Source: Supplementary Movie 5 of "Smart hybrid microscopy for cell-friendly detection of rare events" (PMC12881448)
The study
The authors build a microscope that watches living COS-7 cells (African green monkey kidney line) in phase contrast, while a neural network scores each moment for a chosen rare event. When the score passes a threshold, fluorescence imaging is switched on alongside phase contrast.

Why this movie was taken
It is one of two example two-colour recordings using the network trained to detect contacts between mitochondria (tubular in phase contrast) and spherical organelles. Left: phase contrast (gray) with the above-threshold event score overlaid (orange). Right: triggered fluorescence, with lipid droplets stained by LipidTOX (magenta) and lysosomes by LysoTracker (cyan; Red in the results and movie caption, Green DND-26 in the methods). Mitochondria have no fluorescent marker. "Inactive" on the right panel means that fluorescence is off, so black there does not mean absence of the organelle. Live cells, 37 °C, 63x widefield, 1 frame per second, clock 0 to 33 s. Scale bar 10 µm.

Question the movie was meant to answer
Where and when does the network report a contact, and which stain, if any, marks the spherical organelles there?

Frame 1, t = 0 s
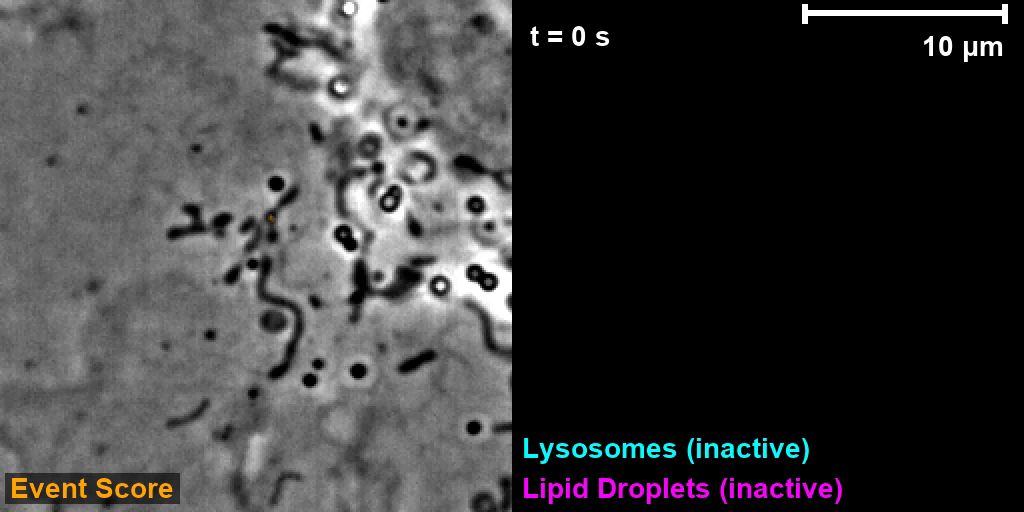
This is the cytoplasm of a living COS-7 cell, where mitochondria share crowded space with lipid droplets, lysosomes and other vesicles. In mammalian cells, motors move these organelles along microtubules, and mitochondria also bend, divide and fuse. When membranes come within tens of nanometres, tethers can hold them together: droplet contacts can pass fatty acids to mitochondria or support droplet growth, and lysosome contacts can influence fission and ion or lipid exchange. Widefield imaging cannot resolve such gaps, so a "contact" here means apparent touching, which could also be passing or overlap in depth.

Phase contrast shows dense organelles without labels. Mitochondria range from short rods to one sinuous tubule several micrometres long, with a larger, paler round body, possibly an endolysosome, in its bend. Compact, sharply haloed spheres suit refractile lipid droplets, but shape alone cannot exclude lysosomes. Organelles crowd toward one side, probably the thicker, more central cytoplasm.

The network already reports a tiny above-threshold spot where a short mitochondrial rod meets small rounded bodies, close to a dark sphere. Fluorescence is still off, so neither stain can yet identify the partner, and one frame cannot distinguish a tethered pair from a chance encounter or a beaded mitochondrion.

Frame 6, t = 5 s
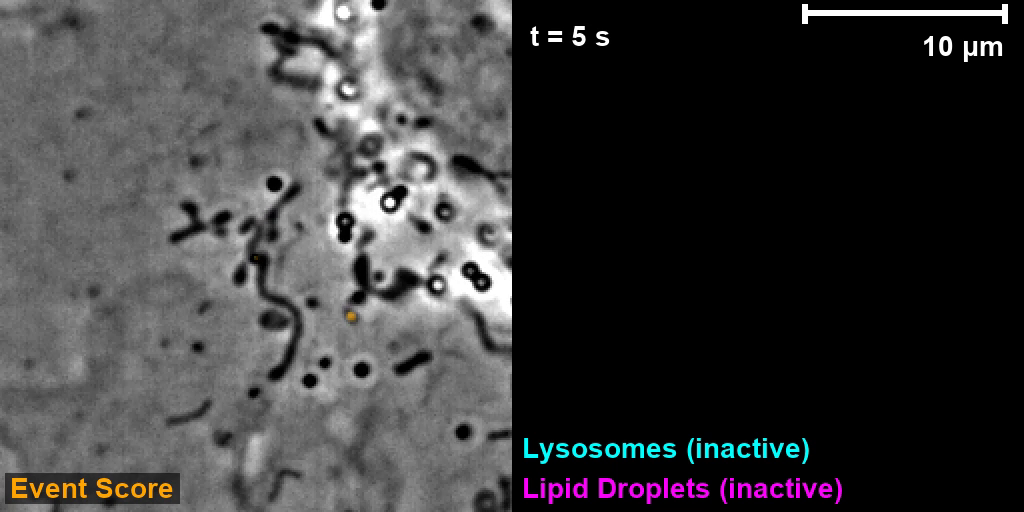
The long mitochondrion and a small sphere beside its upper end have come together: a visible gap at the start closes by about 3 s, and the network's score appears there and persists to 5 s. That fits a contact lasting at least two seconds, though a tether cannot be seen. The first reported site drops below threshold within a second, so it was probably a marginal or passing encounter.

The strongest score now lies below a mitochondrial cluster in the denser cytoplasm. What first looked like a thin tail resolves by about 3 s into a compact round bead against the cluster and a small body beneath it, which is scored from 4 s and looks separate by 5 s. This could be the tubule pearling or dividing, a vesicle leaving it, or a short mitochondrion that had been lying against a separate sphere.

Nearby, one sphere jumps about 1.7 µm between 4 and 5 s and a paired sphere shifts and turns, probably pulled by microtubule motors. Fluorescence remains off, so the partners are still unidentified.

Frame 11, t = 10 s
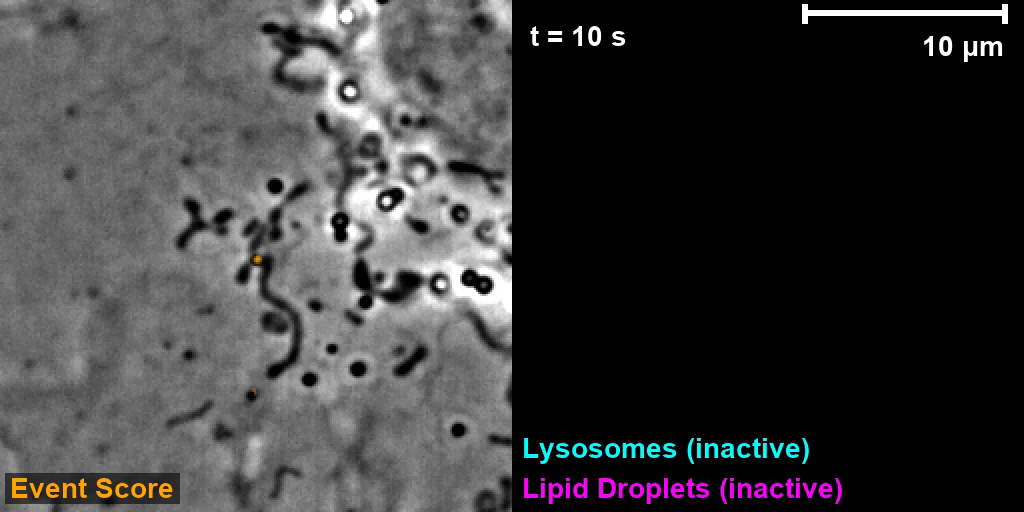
The apparent contact at the upper end of the long mitochondrion has held: the network reports it in every frame from 5 to 10 s, about seven seconds in all, with a score that fluctuates and strengthens at 7 and 10 s. That persistence makes a chance pass less likely and probably reflects docking, although crowding or overlap in depth could also hold the organelles close.

Below the mitochondrial cluster, the score is gone by 6 s. The separated small body stays nearly in place and looks like a thin, short rod, while the compact round body remains against the cluster. A spherical vesicle leaving is therefore unlikely; either a mitochondrial tail pinched off, or a short mitochondrion drew away from a sphere docked at the cluster.

Paired spheres deeper in the cytoplasm turn or overlap more yet stay together, while some single spheres shift by less than a micrometre, by transport or jostling. A new, barely visible score marks a sphere below the long mitochondrion, with no clear mitochondrial partner. Fluorescence remains off, so the spheres' identities are still open.

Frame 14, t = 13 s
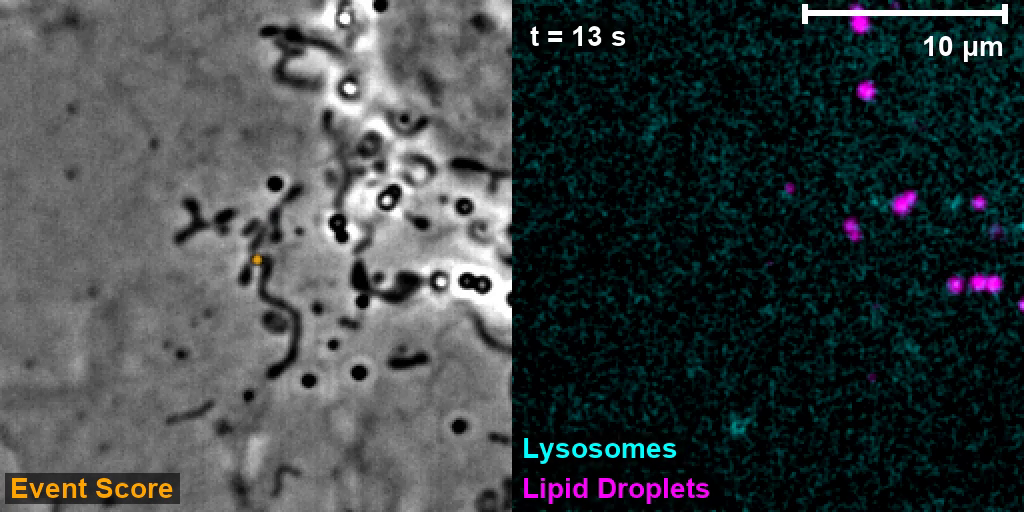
The contact at the upper end of the long mitochondrion persists through 13 s, about ten seconds in all, which strengthens the case for docking, although a tether remains unproven. Fluorescence is now on, and a dim but distinct LipidTOX speck lies exactly there, once the slight offset between panels is allowed for. It is far fainter than the bright droplets but clearly above background, so the partner is probably a small lipid droplet. No LysoTracker spot marks it.

LipidTOX clearly labels most haloed spheres in the denser cytoplasm, including the pairs that moved together, so those are lipid droplets. The dark spheres near and below the long mitochondrion vary: some carry a dim speck and others none in this frame. They may be small or poorly stained droplets or other vesicles, so shape alone cannot settle it.

LysoTracker is weak and noisy, with one plausible acidic body near the lower short mitochondria. The large pale body lacks clear signal, so my endolysosome suggestion is unsupported but not excluded. Meanwhile, a thick mitochondrial rod swings toward horizontal by 12 s, probably pulled at one end.

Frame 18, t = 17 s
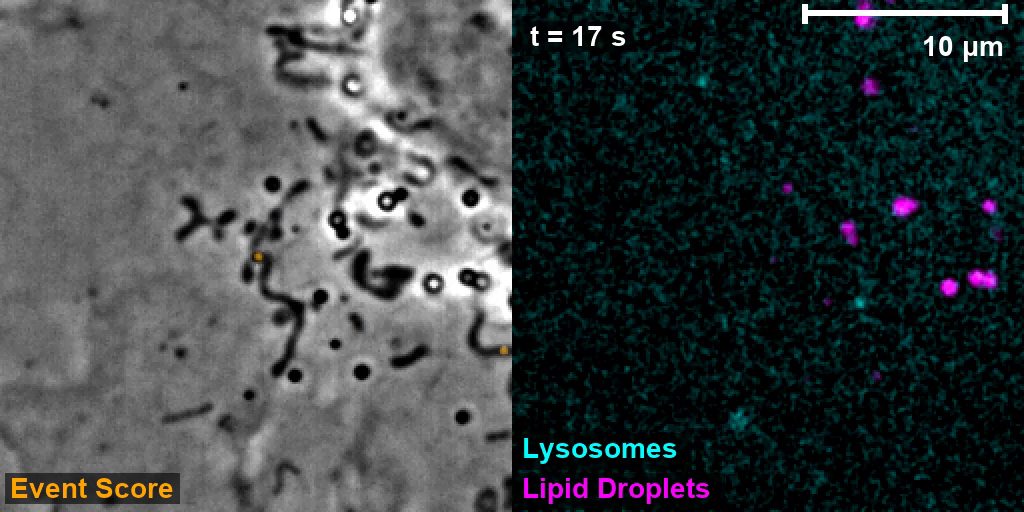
The most active organelle now is the dark sphere at the base of the thick mitochondrial cluster, which leaves it and travels about 2 µm toward the long mitochondrion, fastest in the last second. A faint but definite LipidTOX speck moves with it, so it is probably a weakly stained droplet carried by a motor. As it arrives, the mitochondrion's middle kinks sharply toward it between 16 and 17 s. A droplet pulling on the tubule, or both riding one microtubule track, could explain this, but the network reports no contact there. A LysoTracker spot lies close to the droplet at 15 s and behind it at 17 s, over a small faint body that is probably a lysosome.

The contact at the mitochondrion's upper end survives the bending, now about 14 s old, with a weaker score at 16 and 17 s. Its LipidTOX speck is present in every frame and strengthens at 17 s, which supports a small droplet as the partner. The thick cluster curls tightly by 15 s, then partly reopens. A new score appears at 17 s on another sharply bent mitochondrion at the field's edge, without a stained partner.

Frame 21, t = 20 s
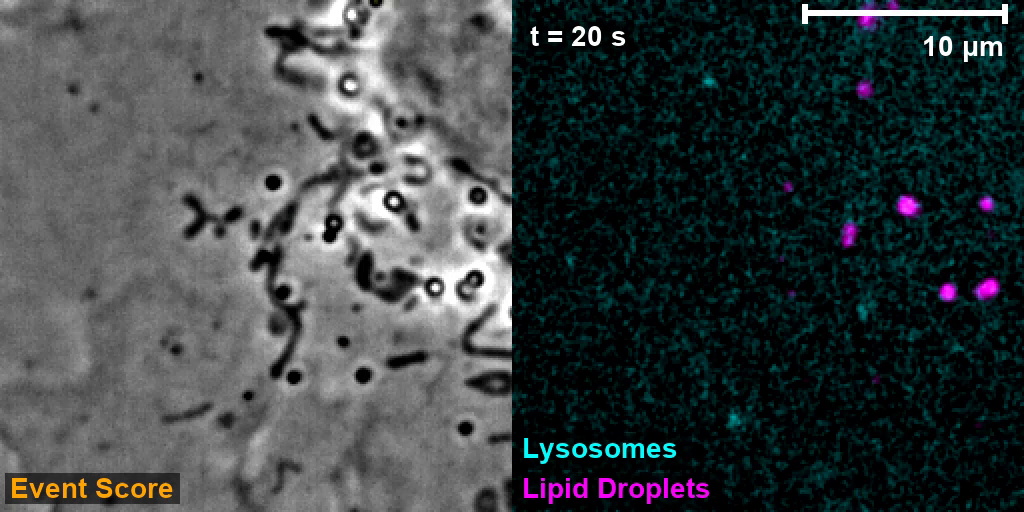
The weakly stained droplet now completes its journey to the long mitochondrion, crossing about 2 µm in 3 s at a fairly steady 0.6 µm/s, a speed that suits microtubule-motor transport. Its faint LipidTOX speck, nearly lost at 18 s, is with it at 19 and 20 s, while the LysoTracker spot stays behind with the small faint body, so the two were separate organelles. The network scores the droplet only at 18 s, during approach; by 20 s it touches or overlaps the tubule without a score. The kink relaxes as the droplet arrives, leaving a short side spur, consistent with released tension, although a tether is unseen.

At the upper end, the score ends after 19 s, about 16 s in all. The bodies look even closer at 20 s and the LipidTOX speck remains there, shifting with them, so the lost score does not show separation.

Just above, a mitochondrial arm extends about a micrometre between 18 and 19 s and meets other tubules; fusion or simple crossing could explain this. In the denser cytoplasm, the dark companion of a strongly stained droplet disappears against it at 18 s and their two LipidTOX spots become one round spot; overlap or fusion would look alike here. Another droplet pair turns.

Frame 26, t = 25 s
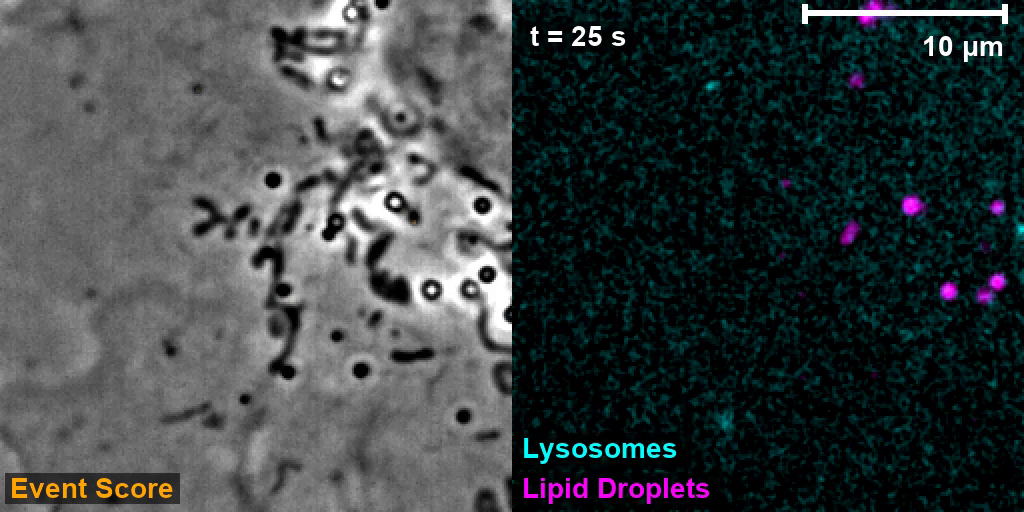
The delivered droplet now stays docked at the long mitochondrion, shifting back and forth by about 0.3 µm but going nowhere for five seconds after its fast run, as expected if its motor disengaged or a tether took hold. The network reports it only at 21 s and 24 s although the two look close throughout, so the gaps in score do not mean separation. The upper-end contact is unscored, yet its LipidTOX speck stays in place in every frame.

The best-identified contact so far lies in the denser cytoplasm: a short mitochondrial rod draws slightly away from a strongly LipidTOX-positive droplet around 22 to 23 s, then closes on it again, with a clear score on the rod at 24 s fading by 25 s. That droplet's spot bulges to one side at 22 to 23 s, so its hidden companion probably overlaps it rather than having fused. The lower tip of the long mitochondrion also meets a dark sphere by 22 s and stays against it, unscored, with at most a trace of LipidTOX.

Nearer the edge, two droplets that had overlapped separate at 25 s into LipidTOX spots about 1 µm apart, so they had not fused. Another droplet sharpens in phase contrast and LipidTOX at 22 to 23 s, then blurs, probably moving in depth. LysoTracker marks no scored contact; its brightest spot appears unscored at the field's edge at 24 to 25 s, probably a lysosome near a curled mitochondrial tubule.

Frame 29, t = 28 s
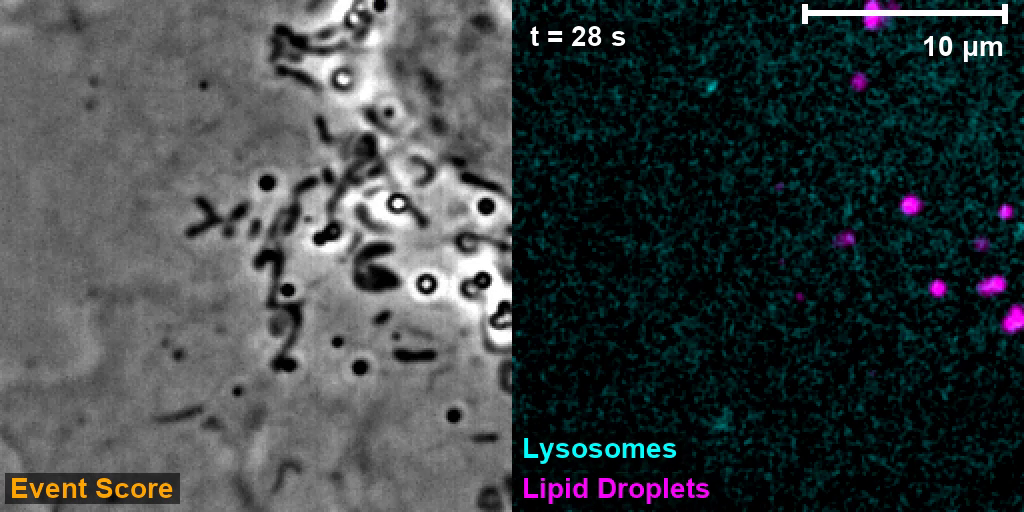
The network falls silent after 25 s, yet the mitochondria and droplets stay close together. The short mitochondrial rod now extends as a tail from the strongly LipidTOX-positive droplet and keeps touching it through 28 s, so that contact outlasts its score. At the long mitochondrion's upper end, where two round bodies show in the hook at 27 s, the dim LipidTOX speck persists through 28 s without a score. The delivered droplet also remains at this mitochondrion; its speck, absent at 26 and 27 s, is bright again at 28 s, probably because it moves in depth. Another LipidTOX spot brightens as a sphere sharpens at the end of a neighbouring mitochondrial tubule, probably for the same reason, and that apparent contact is unscored.

Droplets continue to rearrange in groups: one pair swings from nearly upright toward horizontal without separating, while two others close up by 27 s and a bright cluster enters from the edge. Touching does not show fusion. The thick mitochondrial cluster bends into a C as its upper arm turns.

LysoTracker marks a tiny body in the thin cytoplasm, plausibly a lysosome, far from any mitochondrion, and still marks the body at the field's edge, more weakly.

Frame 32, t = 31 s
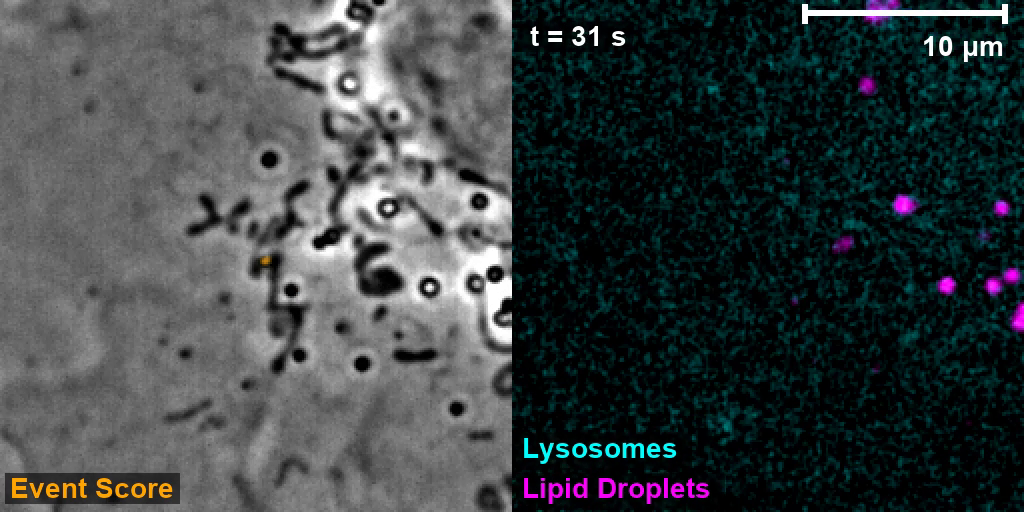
Contacts at the long mitochondrion now loosen at some sites and are flagged again at others. The delivered droplet scores at 29 and 30 s, about 9 to 10 s after arriving, with a clear LipidTOX speck, then by 31 s shifts about 0.2 µm outward and loses its score, so its docking may be weakening. At the mitochondrion's upper end the score returns at 30 and 31 s, just as the LipidTOX speck that had marked it through 29 s drops out. The droplet may have left focus or moved off while another dark body holds the place. The sphere at the lower tip moves about 0.7 µm away, leaving a clear gap, so that unscored contact probably ended; it carries a faint, flickering LipidTOX signal.

In the denser cytoplasm, a brief score at 29 s marks the swollen end of another mitochondrion, beside a small body that carries neither stain. The short mitochondrial rod draws out thinner and longer as its LipidTOX-positive droplet moves the opposite way. An attachment under tension could explain this, but a narrow gap is now possible.

Another dark sphere runs about 0.8 µm in the last second, probably by motor, and its faint LipidTOX speck follows, suggesting a weakly stained droplet. Two closed-up droplets separate again, arguing against fusion. The tiny LysoTracker body in the thin cytoplasm dims after 28 s, and no lysosome marks a scored contact.

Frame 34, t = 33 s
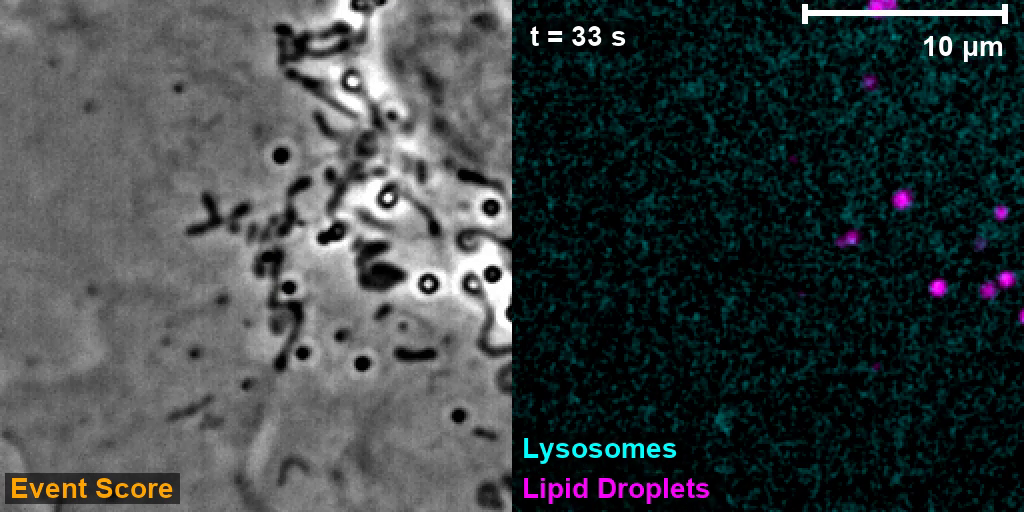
The delivered droplet briefly presses back against the long mitochondrion: it moves about 0.5 µm inward at 32 s, the network scores it, and its LipidTOX speck is clear there. By 33 s it has moved outward again and the score is gone. The outward shift I read as weakening was therefore probably part of back-and-forth motion, compatible with either a loose tether or confined jostling.

At the mitochondrion's upper end, the score strengthens at 32 s and vanishes at 33 s, although the dark bodies still look joined in a hook. The LipidTOX speck that sat there from 13 to 29 s is still missing, so a droplet was probably present during the long first contact, but the body scored now has no identity.

The other dark sphere continues about 0.6 µm in two seconds with its faint LipidTOX speck, supporting transport of a weakly stained droplet. Deeper in, a mitochondrial tubule curls around a dim LipidTOX spot with a little LysoTracker signal, which could be overlap or noise; this is unscored. Overall, LipidTOX supports droplets at several scored contacts, while LysoTracker clearly identifies none.

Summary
In this COS-7 cell, mitochondria and droplets move, bend and meet, probably through microtubule motors, jostling and tethers that widefield imaging cannot resolve. From about 3 s, a small body stays against the long mitochondrion's upper end; the score lasts until 19 s and returns at 30 to 32 s. A dim LipidTOX speck marks this site in every frame from 13 to 29 s, so a small droplet was probably docked there. Near 5 s, below the thick mitochondrial cluster, a small rod separates from a round body that stays behind.

That round body is a weakly LipidTOX-positive sphere: from about 14 to 20 s it leaves the cluster and reaches the long mitochondrion, running at about 0.6 µm/s over its last 2 µm. It then stays there, shifting back and forth. In the denser cytoplasm, a short mitochondrial rod draws away from a bright droplet, closes on it again by 24 to 25 s, then lengthens as a tail while the droplet moves oppositely. Droplet pairs turn, overlap and separate without demonstrated fusion. Lipid transfer was not measured.

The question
Partly. The network reports contacts mainly at the long mitochondrion's upper end (3 to 19 s, 30 to 32 s), at the delivered droplet (18, 21, 24, 29, 30 and 32 s) and at a short rod in the denser cytoplasm (24 to 25 s). Brief scores appear elsewhere, including bent or swollen mitochondria at 17 and 29 s with no stained partner. LipidTOX strongly marks the rod's partner, faintly marks the delivered droplet, and faintly but consistently marks the upper end from 13 to 29 s; it is absent there when the score returns at 30 s. LysoTracker marks no scored partner, but its weak, noisy signal cannot exclude lysosomes; its clearest spots are unscored. Events before fluorescence started, between 12 and 13 s, lack simultaneous identification. Scores often vanish while organelles still look joined, so their durations are not contact lifetimes.

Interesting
First, the long mitochondrion kinks toward the approaching droplet at 16 to 17 s, then relaxes to leave a spur as it arrives by 20 s. The droplet may pull it, or both may share a track. I am moderately sure of the shape change, not its cause. Label microtubules and mitochondria, image faster, and perturb kinesin, dynein or droplet tethers.

Second, score and stain come apart at the upper end: LipidTOX persists for about 10 s after the score ends, then disappears as the score returns. The droplet may have left focus, or a different body may be scored. The stain change is clear; its meaning is not. Similarly round spheres also differ greatly in LipidTOX. Combine a second droplet dye with perilipin, LAMP1 and peroxisome markers in fast z-stacks, and load cells with oleate.

Third, a small rod separates near 5 s from beneath what proves to be a sphere with faint LipidTOX. This could be fission of a mitochondrial tail, or a short mitochondrion leaving a droplet; I have low confidence in either. Image matrix and outer-membrane markers with Drp1 and a droplet dye from the start, photoactivate matrix GFP to test continuity, and inhibit Drp1.

